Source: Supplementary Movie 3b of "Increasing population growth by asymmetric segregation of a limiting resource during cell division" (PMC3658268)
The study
The authors use automated time-lapse microscopy and a microfluidic flow cell to follow single budding yeast cells (Saccharomyces cerevisiae) and their lineages after a shift from rich medium to medium low in a metal such as zinc, and then test how the cells cope with added stresses.

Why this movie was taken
It belongs to the osmotic stress experiment. Cells, apparently the wild-type strain, spent 8.5 h in low-zinc medium and were then switched to low-zinc medium with 150 mM NaCl and 1.2% Triton X-100. The view is a single panel that looks like bright field, showing a colony growing as a flat layer at 30 °C. The blue dot is a tracking mark on one mother cell; red dots mark its daughter cells. The dots are not fluorescence. The strain carries bud-neck (Cdc10-GFP) and nuclear (Acs2-mCherry) labels, but they do not appear in the frames seen. Images in the study were generally taken every 6 min; the interval here is not confirmed. No clock or scale bar is seen, and it is unsure when the stress starts within the clip.

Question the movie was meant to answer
What happens over time to the marked mother cell and to its daughters in this stress experiment?

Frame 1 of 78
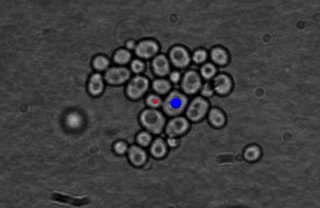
These are budding yeast growing as a flat clone, in which each mother builds a bud, sends a nucleus and a share of vacuole and cytoplasm through the neck, and then separates from a smaller daughter. The daughter usually has to grow before it can bud. The marked mother sits in the middle of a patch of roughly 25 to 30 cells, touching the smaller cell tracked as her daughter; without the neck label, I cannot tell whether the two have separated.

Many larger cells hold one or two round, darker compartments, most likely vacuoles. In yeast, the vacuole stores zinc and can release it when supply falls, while Zap1 raises zinc uptake. It also buffers water, so it matters in both zinc shortage and osmotic stress. Salt draws water out, and cells normally answer through the Hog1 pathway by accumulating glycerol; Triton X-100 probably adds strain on the membrane. The test is whether mother and daughters, sharing a lineage but differing in age and inherited contents, cope equally.

For now the colony looks intact and proliferative: small buds or young daughters lie beside large cells, suggesting unsynchronised division, and most outlines are smooth and full, with no widespread shrinkage or lysis. This frame alone cannot show whether stress has begun.

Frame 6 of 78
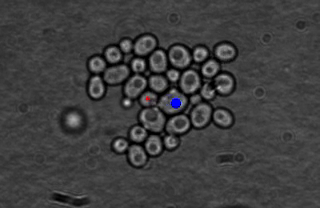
The colony keeps growing and budding, so at least some cells are still passing Start, the commitment to a new division. A large cell beside the tracked daughter pushes out a point at its free edge, which rounds into a small bright bud over the next few frames. In yeast, Cdc42 directs actin and secretory vesicles to one such site, and turgor expands the newly made wall there. A second small bud appears between the marked mother and her neighbour away from the daughter; its parent is unclear. The small bud or young daughter at the colony's top edge also enlarges.

The mother herself becomes wider and more angular, probably through growth squeezed by her neighbours, and her daughter shifts outward and grows by about a tenth in outline area, with no bud of her own visible. The larger cells together gain about 1% in area per frame, whereas a strong osmotic shock would soon shrink them, so salt has probably not arrived yet, or its first effect has passed. The lone cell, unattached to the clone, slips out of the field; medium in this chamber flows above a membrane rather than over the cells, so what moved it is unclear.

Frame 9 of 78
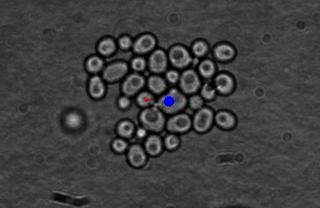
Several cells are still entering new cycles, directing wall growth to fresh sites. A lower-edge cell shifts outward as a bright point appears in the gap beside the large cell touching the mother; within two frames it rounds into a bud, most likely the shifted cell's own. In the upper part of the colony, a large vacuolated cell first bulges toward its neighbours, then carries a tiny bud there. The two buds noted earlier also enlarge, so cells are sustaining bud growth as well as starting it.

The marked mother remains full and tapers toward her tracked daughter. A small bright tip persists at her opposite-facing flank beneath neighbouring cells, and another spot lies near the daughter; either could be an early bud, but neither has clearly grown. The daughter shows little growth over these frames and no bud, perhaps still in G1.

The larger cells pause in size and turn slightly more refractile. This could be the first mild water loss, although three frames are too few to tell. In other work, salt shock transiently disperses polarised actin and delays the cycle through Hog1, so continued budding argues against a strong shock, though not against a mild or gradual one.

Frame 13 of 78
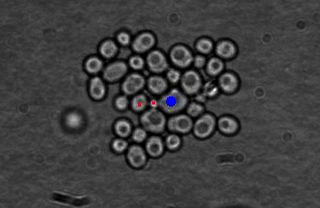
The marked mother has committed to another cycle and is building a second bud. The speck between her and the first daughter, which I left open, rounds up and is tracked as her new daughter while the first is pushed outward. In haploid yeast, landmark proteins and Rsr1 steer Cdc42 to a site beside the last division; this placement would fit that axial pattern, though the ploidy is not given. The first daughter still has no visible bud but is enlarging, consistent with a small newborn cell growing through a long G1. The mother's other bright tip has not grown, so a bud there looks less likely.

Buds in the upper colony and near the lower edge also enlarge, and another small bud appears beyond the mother's far flank. Vacuoles become more lobed in one neighbour and appear to merge in another, so the vacuoles show no common osmotic response. The larger cells have, however, scarcely gained area since about frame 7 and look steadily more refractile, which would suit slow water loss as salt diffuses in; the evidence is still weak.

One cell near the outer edge looks broken and glaring, but a dark piece of debris has lain across that spot since the first frame, so this does not count as a death.

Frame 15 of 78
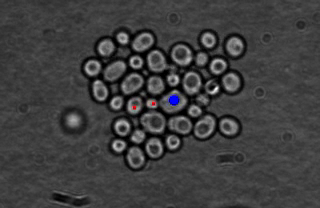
The marked mother keeps feeding growth into her second bud. The tracked bud widens from a speck to a short oval, so polarised secretion and turgor are still adequate. It appears more separated from the first daughter, which moves outward and is still enlarging, to about 1.4 times her area at the start, without a visible bud. The mother's upper tip flattens into her outline, making a separate bud there less likely still.

In the upper colony, a small cell moves away from the large vacuolated cell and acquires a clear, dark centre, probably a vacuole. A faint spot then appears in the gap, possibly a new bud, but its parent is uncertain.

Gaps widen around several cells as peripheral neighbours spread, while the larger cells stay at almost the area they had near frame 7 and their rims keep brightening. A pause in enlargement with rising refractility is what mild, gradual loss of water would give, so the stress may already be reaching the clone. Weaker adhesion, which Triton might cause, could also widen gaps. There is no sharp collective shrinkage, so the onset cannot be dated to one frame. Growth has not stopped everywhere: small buds and young cells still expand.

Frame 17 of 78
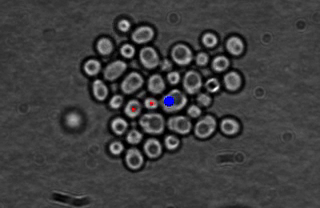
The marked mother is still supplying membrane and wall to her second bud, which becomes a fuller oval, while the first daughter is pushed outward again and gains a little area but no bud. The tracking dot moves off the mother's centre and reveals a large vacuole; it was probably hidden before, so this is not evidence of stress swelling.

The faint spot in the upper colony becomes a clearer bud. It shifts along with the large vacuolated cell, while the small cell beside it barely moves, so the large cell is its likely parent.

Two top-edge cells and a small interior neighbour move outward, mostly in one quick step, and then drift less. Growth pressure may have overcome a weak contact, or Triton may have loosened it.

Across the clone, cells are now at their most refractile so far, about a tenth brighter than around frame 7, while the larger ones have gained almost no area since then. Lasting glare with stalled enlargement fits concentrated cytoplasm after mild water loss better than a focus shift, since fixed specks beside the clone keep their contrast. The stress has therefore probably arrived, gently enough that small buds still grow.

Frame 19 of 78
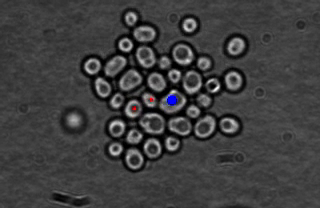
Weak adhesion at the colony's outer edge gives way. After little movement at first, two peripheral cells vanish within one frame step and a third is stranded away from the clone, probably one of the small neighbours that had been loosening. Growth pressure alone is unlikely to remove cells so fast. Medium flows above a membrane rather than across the cells here, so a brief pressure disturbance or lifting of that membrane, perhaps helped by Triton-weakened contacts, is a better guess than simple washing away. The remaining larger cells neither shrink sharply nor enlarge, and they stay highly refractile, so mild osmotic strain probably persists.

The marked mother's second bud lengthens slightly and pivots away from her while her tapered side rounds up. The widening gap could mean separation, but a bud can also swing on its neck, and the neck is unresolved. Her upper tip is brighter again, so an early bud there should stay open. The first daughter remains unbudded although she is now about 60% larger in outline area than at the start, so she has not lacked growth.

In one large upper cell, a second vacuolar compartment becomes distinct. Fission is possible, as salt can fragment vacuoles (PMC9282455), but a lobe turning into view would look similar.

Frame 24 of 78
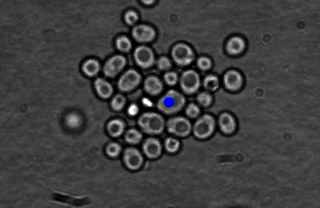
The marked mother's two daughters die, one after the other, while she stays intact. The second daughter goes first: within one frame step she shrinks from a soft oval to a small, intensely refractile rod. Two frames later the first daughter collapses as abruptly, losing her visible vacuole, and both remain condensed. The plasma membrane or vacuole probably failed, so turgor was lost and the contents condensed; 150 mM salt alone would normally cause milder, recoverable shrinkage (400 mM cost cells about 30% of their volume, mostly regained in 45 min; PMC3835318). Because the mother keeps her volume and vacuole, the second daughter's cytoplasm was probably already sealed off by cytokinesis.

Both had been growing until shortly before: the first had gained about 60% in area and the second had reached about a third of her mother's. Simple failure to grow does not explain their deaths. Similar-sized neighbours survive, so small size or an osmotic shock hitting all cells equally cannot explain them either. The sisters may share an inherited weakness, perhaps in zinc supply or wall and membrane integrity, exposed by salt and detergent.

The other cells meanwhile begin to enlarge again and lose some of their glare, as cells adapting to mild osmotic stress would. The deaths therefore fall at the end of the pause. The upper cell's two vacuolar compartments quickly appear as one again, arguing against lasting fission.

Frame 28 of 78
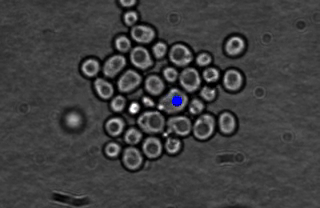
The marked mother is probably starting a third bud despite losing both daughters. A bright point appears at her tapered end, next to the dead second daughter, and becomes clearer in the next frame, again suggesting axial site choice. This supports the earlier view that cytokinesis had already isolated that daughter. About 15 frames separate the two bud emergences, or roughly 90 min if the interval is 6 min, so her cycle has not stopped. A fragment of the dead daughter is a less likely explanation.

The second daughter's remnant dims over several frames, probably as contents leak out, while the first stays condensed.

The large cell below the mother also forms a tiny bud, and a large upper cell grows a pointed corner, so growth continues around the deaths. The surviving larger cells gain about 1% in area per frame, close to their early rate, so most of the clone has resumed enlargement.

The small cells on the mother's outer flank slide together in one step. The cell that had lain under the dark debris emerges with an intact rim and a vacuole, and its neighbour moves beneath the debris instead.

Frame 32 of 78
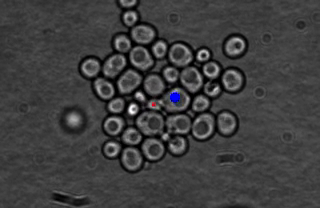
The marked mother has committed to a third bud. The bright point at her tapered end extends toward the dead second daughter, then broadens and softens into a small bud, tracked as her new daughter. This settles the doubt about a fragment: the remnant remains a separate rod, pushed outward as the bud fills the gap. She can therefore still polarise secretion and keep enough turgor to expand new wall. Her own outline becomes rounder without obvious volume loss, and her upper tip still makes no separate bud.

The dead daughters show no recovery. Whether the third shares their weakness is untested, because their collapse came after substantial growth.

The tiny bud below the mother also enlarges, so growth is not unique to her. At the colony's upper outer edge, however, one small cell becomes more compact, with a brighter rim and darker centre, while its neighbours grow dimmer. This is the young cell that budded from the large upper cell around frames 9–10. It could be losing water on its own or have shifted in focus, so I would not call it death.

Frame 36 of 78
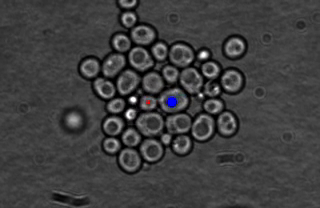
The marked mother keeps building her third daughter, which widens from a narrow bud into a rounder cell. The bright link between them persists until the last step, when both cells move, the mother becomes a smoother oval and a dark gap replaces it. Septum formation and cytokinesis could explain this, but a bud pivoting on its neck could look the same.

The small cell at the upper outer edge collapses in one frame step into a dense, refractile body and stays that way, so water loss or focus alone no longer fits. Its membrane barrier has probably failed. It emerged about 23 frames ago from the large upper cell beside it, which stays intact, so another young daughter has died beside a surviving parent and the pattern is not confined to the marked mother. The second daughter's remnant compacts from a rod to a dot, though it may partly have turned on end.

The large upper neighbour extends its pointed corner, and a bright spot, probably its bud, appears beyond it. The bud below the mother also enlarges, so the surviving cells still sustain polarised growth.

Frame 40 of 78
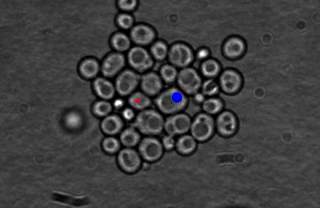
The marked mother and third daughter have probably finished dividing. The daughter moves steadily away while the gap stays dark, which favours separation over the pivoting bud I left open, although the neck itself is unresolved. The daughter still enlarges, becoming diamond-shaped as she fills the space between neighbours and pushes the first two daughters' remnants outward. Her wall expansion and turgor therefore still hold. She is already larger than the second daughter was at death and about the size the first had reached, so from here her fate can be compared with theirs.

The mother keeps her volume and large vacuole. Her tapered end carries a persistent bright tip, perhaps wall left at the division site or a very early fourth bud.

The spot beyond the large upper neighbour's corner swells into a round bud, confirming growth there. The large cell beneath the third daughter develops a small outward point in the last frame, possibly a new bud. The bud near the lower edge stays joined to the large cell below the mother; it looks ragged only after the adjacent cell, which carried dark debris, shifts away, so debris is likelier than damage. No collective shrinkage appears.

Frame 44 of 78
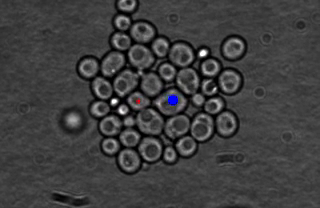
Several neighbours of the marked mother are growing buds, so the clone still starts cycles despite the scattered deaths. The large cell beneath the third daughter turns the outward point I left open into a bright speck, then a round bud over the next three frames, confirming polarised growth there. The bud beyond the large upper neighbour's corner also fills out. Another small point persists where three upper cells meet, probably an early bud, though its parent is unclear.

The bud near the lower edge becomes a smooth oval with a darker centre as it moves outward, confirming that it is sound.

The marked mother stays full, but her bright tip does not grow. About 16 frames after her third bud appeared, close to the previous gap of about 15, no fourth is clear; one slightly longer cycle is not an arrest. The third daughter remains intact and grows by about 5%, with no visible bud, perhaps in G1. Both her sisters were also growing until just before they died, and the first was no larger than this, so steady growth does not yet prove her safe.

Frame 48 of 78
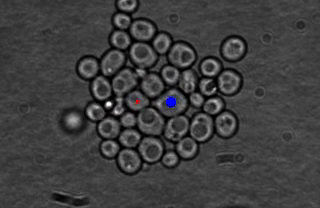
A large neighbour touching the marked mother dies, so collapse is not confined to daughters or small cells. The cell first becomes rounder, with one blurred dark compartment in place of its irregular vacuole, then within one frame step shrinks to a narrow, grainy body and stays that way. Vacuole and plasma membrane probably failed together, releasing turgor and mixing the contents. The vacuole may have swollen or fused first, but focus could contribute. This is the cell that had just made the bud at its pointed corner; the bud stays intact and shows a small dark centre, probably a vacuole, so here the parent dies and the daughter survives. They were probably already sealed from each other.

Contact with the dying cell does not harm the mother. She remains full but shows no fourth bud about 20 frames after the third emerged, against 15 before, so her cycle now looks prolonged, perhaps at G1. The third daughter has outlived the second, which died about ten frames after emerging, and is now larger than either sister became, though unbudded.

The large neighbour above the remnants narrows into a point that reaches down beside them, probably a bud. It overlaps the first daughter's remnant, which may be why that remnant looks dimmer and ragged. The dead outer-edge cell disappears in one step.

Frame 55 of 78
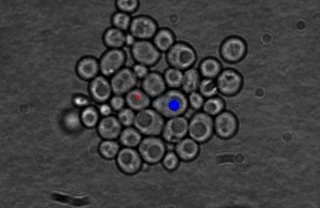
The marked mother is still holding back her next division. About 27 frames after her third bud emerged, against 15 for the previous gap, her tapered end keeps its bright inner tip but releases no fourth bud. She stays full and still enlarges, so this looks like prolonged G1 or a blocked bud rather than loss of turgor. The third daughter grows slowly and keeps smooth margins, but has no bud of her own.

Nearby, the point beside her sisters' remnants rounds into a small bud. The large neighbour above is its parent, because the outgrowth ran from that cell's narrowed corner, while the third daughter's outline stayed rounded. Both remnants are pushed outward in one early step, one past the outermost neighbour, and then stay there; the first daughter's again looks compact and bright, so its earlier raggedness was probably overlap, not breakdown.

Another bud emerges between two upper cells, and the three-cell-junction bud fills out, so others still polarise growth. The collapsed large neighbour does not recover, and no new death appears.

In two upper cells, small bodies change position inside the vacuole, possibly polyphosphate or autophagic material; zinc starvation induces autophagy in other work.

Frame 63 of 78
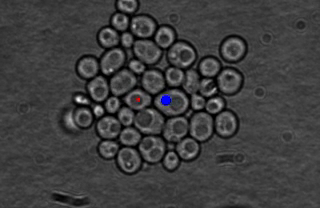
The marked mother keeps her turgor but still does not divide. About 35 frames after her third bud emerged, more than twice the previous gap, her tapered end has broadened and its bright tip has faded. This weakens the early-bud reading. The old point was probably polarised or division-site wall that has since relaxed or been evened out by growth, while a stalled G1 remains likely.

The third daughter survives and becomes more lemon-shaped, with a darker centre, probably a vacuole. Her outward-facing point could begin a bud or simply fit the space left as the small cells there move outward; no separate bud is visible.

Buds in the upper colony grow, and the three-cell-junction bud gains a dark centre, probably an enlarging or newly resolved vacuole. In two lower cells, the vacuole resolves into several lobes and stays that way. Fission can accompany osmotic stress or bud preparation, but focus could contribute, and the cells do not shrink together. No new death appears.

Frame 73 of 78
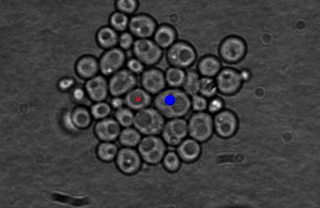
The third daughter has passed Start and is building a bud, something neither tracked sister clearly managed before dying. Her outward point narrows into a tip, becomes a bright speck within a few frames, then a rounded bud, while her own outline relaxes to a fuller oval. About 37 frames after she emerged, she can still focus secretion and keep turgor. This is her first visible bud, since the earlier one near the remnants grew from the neighbour above. It forms opposite her mother, which weakens my axial, haploid reading: haploid daughters usually bud beside the division site and diploid daughters at the far pole (PMC3577668), unless she rotated.

The mother stays full and slightly rounder but bears no fourth bud after about 45 frames, so daughter and mother now differ.

Death also continues. A small cell beyond the mother's far flank loses its vacuole and condenses into a refractile body, probably by membrane failure. It emerged as a bud around frame 5 and so lived for roughly 60 frames, which shows that young cells need not die soon after birth. The large cell nearby extends a point that rounds into a bud. The outcome still differs from cell to cell.

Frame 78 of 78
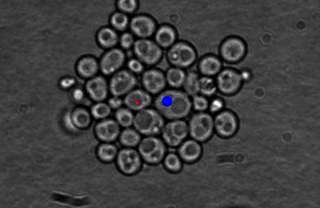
The third daughter keeps feeding growth into her bud. It changes from a compact bright body to a broader, dimmer one, with internal contrast by the last frame, as expected when a bud thickens and receives more cytoplasm. Her own outline stays full, while her two sisters' remnants stay condensed.

The marked mother ends alive, with her volume and large vacuole intact, but without a visible fourth bud about 50 frames after the third, over three times the previous gap. A long G1 remains likely, though the movie cannot separate reversible arrest from permanent loss of division.

Among the other larger cells, enlargement has stopped: most have lost a percent or two in area since about frame 70 and turned slightly more refractile, while the marked mother keeps growing slowly. Vacuoles look more lobed in several neighbours, most clearly the large cell below the mother's far flank. Mild renewed water loss would fit all three, since salt promotes vacuole fission in other work (PMC9282455), but so would failing growth as zinc runs short, and lobes can turn in and out of view.

No further death appears. Within one lineage, two daughters died, one buds and their mother survives without dividing, so a uniform response to the stress does not fit.

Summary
Each yeast mother polarises secretion to one site, uses turgor to expand a bud, then seals it off. Low zinc, salt and detergent would strain this through metal supply, water balance and membrane integrity. Times are frames; 78 frames would be about 7.7 h if the interval was 6 min.

The larger cells gained about 1.3% in area per frame until about frame 7, almost nothing until about frame 19 while becoming roughly a tenth more refractile, then resumed at about 1.2% per frame. That pause fits mild, gradual water loss. The marked mother's second bud appeared around frames 11–12. At its end the second daughter (frame 21), then the first (frame 23), collapsed into refractile bodies, probably through membrane or vacuole failure. The mother kept her turgor and began a third bud around frame 27, which probably separated by frame 40. A young peripheral daughter of another cell collapsed at frame 33, a large neighbour at frame 46 and another small cell at frame 68, while many others kept budding. The third daughter formed her own bud by about frame 66. The mother grew larger but showed no fourth bud for about 50 frames. After frame 70 the other larger cells stopped enlarging.

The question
The marked mother survives and stays full throughout, producing two more tracked daughters, then stops visibly budding. Her first two daughters die (frames 21–23) and never recover, although both had been growing, the first by about 60% in area; her third survives, grows and buds (frames 27–78). Mother and daughters therefore do not share one fate, and neither do the daughters. The authors present the clip as daughters dying while the mother continues to divide; it shows two such deaths, one further division and one exception.

The movie answers what happened to these marked cells clearly, but explains why only partly. Stress onset can be inferred only from the growth pause, there is no unstressed comparison, and one lineage cannot show whether mothers generally outlive daughters. Of five deaths, four were small, young cells, yet many cells born during the clip lived. The large neighbour died soon after budding while its bud survived, so neither size nor being the mother guarantees survival. Division and death are judged from shape, without neck, nuclear or viability signals.

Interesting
First, two daughters of different ages died within two frames, at the end of the growth pause, whereas a third whose bud appeared after growth resumed survived. The stress probably arrived gradually between about frames 7 and 19 and killed vulnerable cells, with the third formed under stress and better adapted; inherited zinc differences are an alternative. Confidence is moderate for the pause and low for its cause. A tracer dye in the switched medium and a zinc sensor across many lineages would test this.

Second, the mother kept enlarging, to about 1.7 times her starting outline area, without budding, so insufficient size is an unlikely cause. She may be held in G1 or senescing. The lack of visible budding is fairly certain; the stage is not. Whi5 localisation, with the strain's Cdc10 and Acs2 labels, would place her in the cycle, and returning rich medium would test reversibility.

Third, dying cells looked different: small ones became compact and refractile, the large neighbour grainy and dim. The order of vacuole and plasma membrane failure may differ, though cell size could explain it. Confidence is low; propidium iodide with a Vph1 marker would test it.

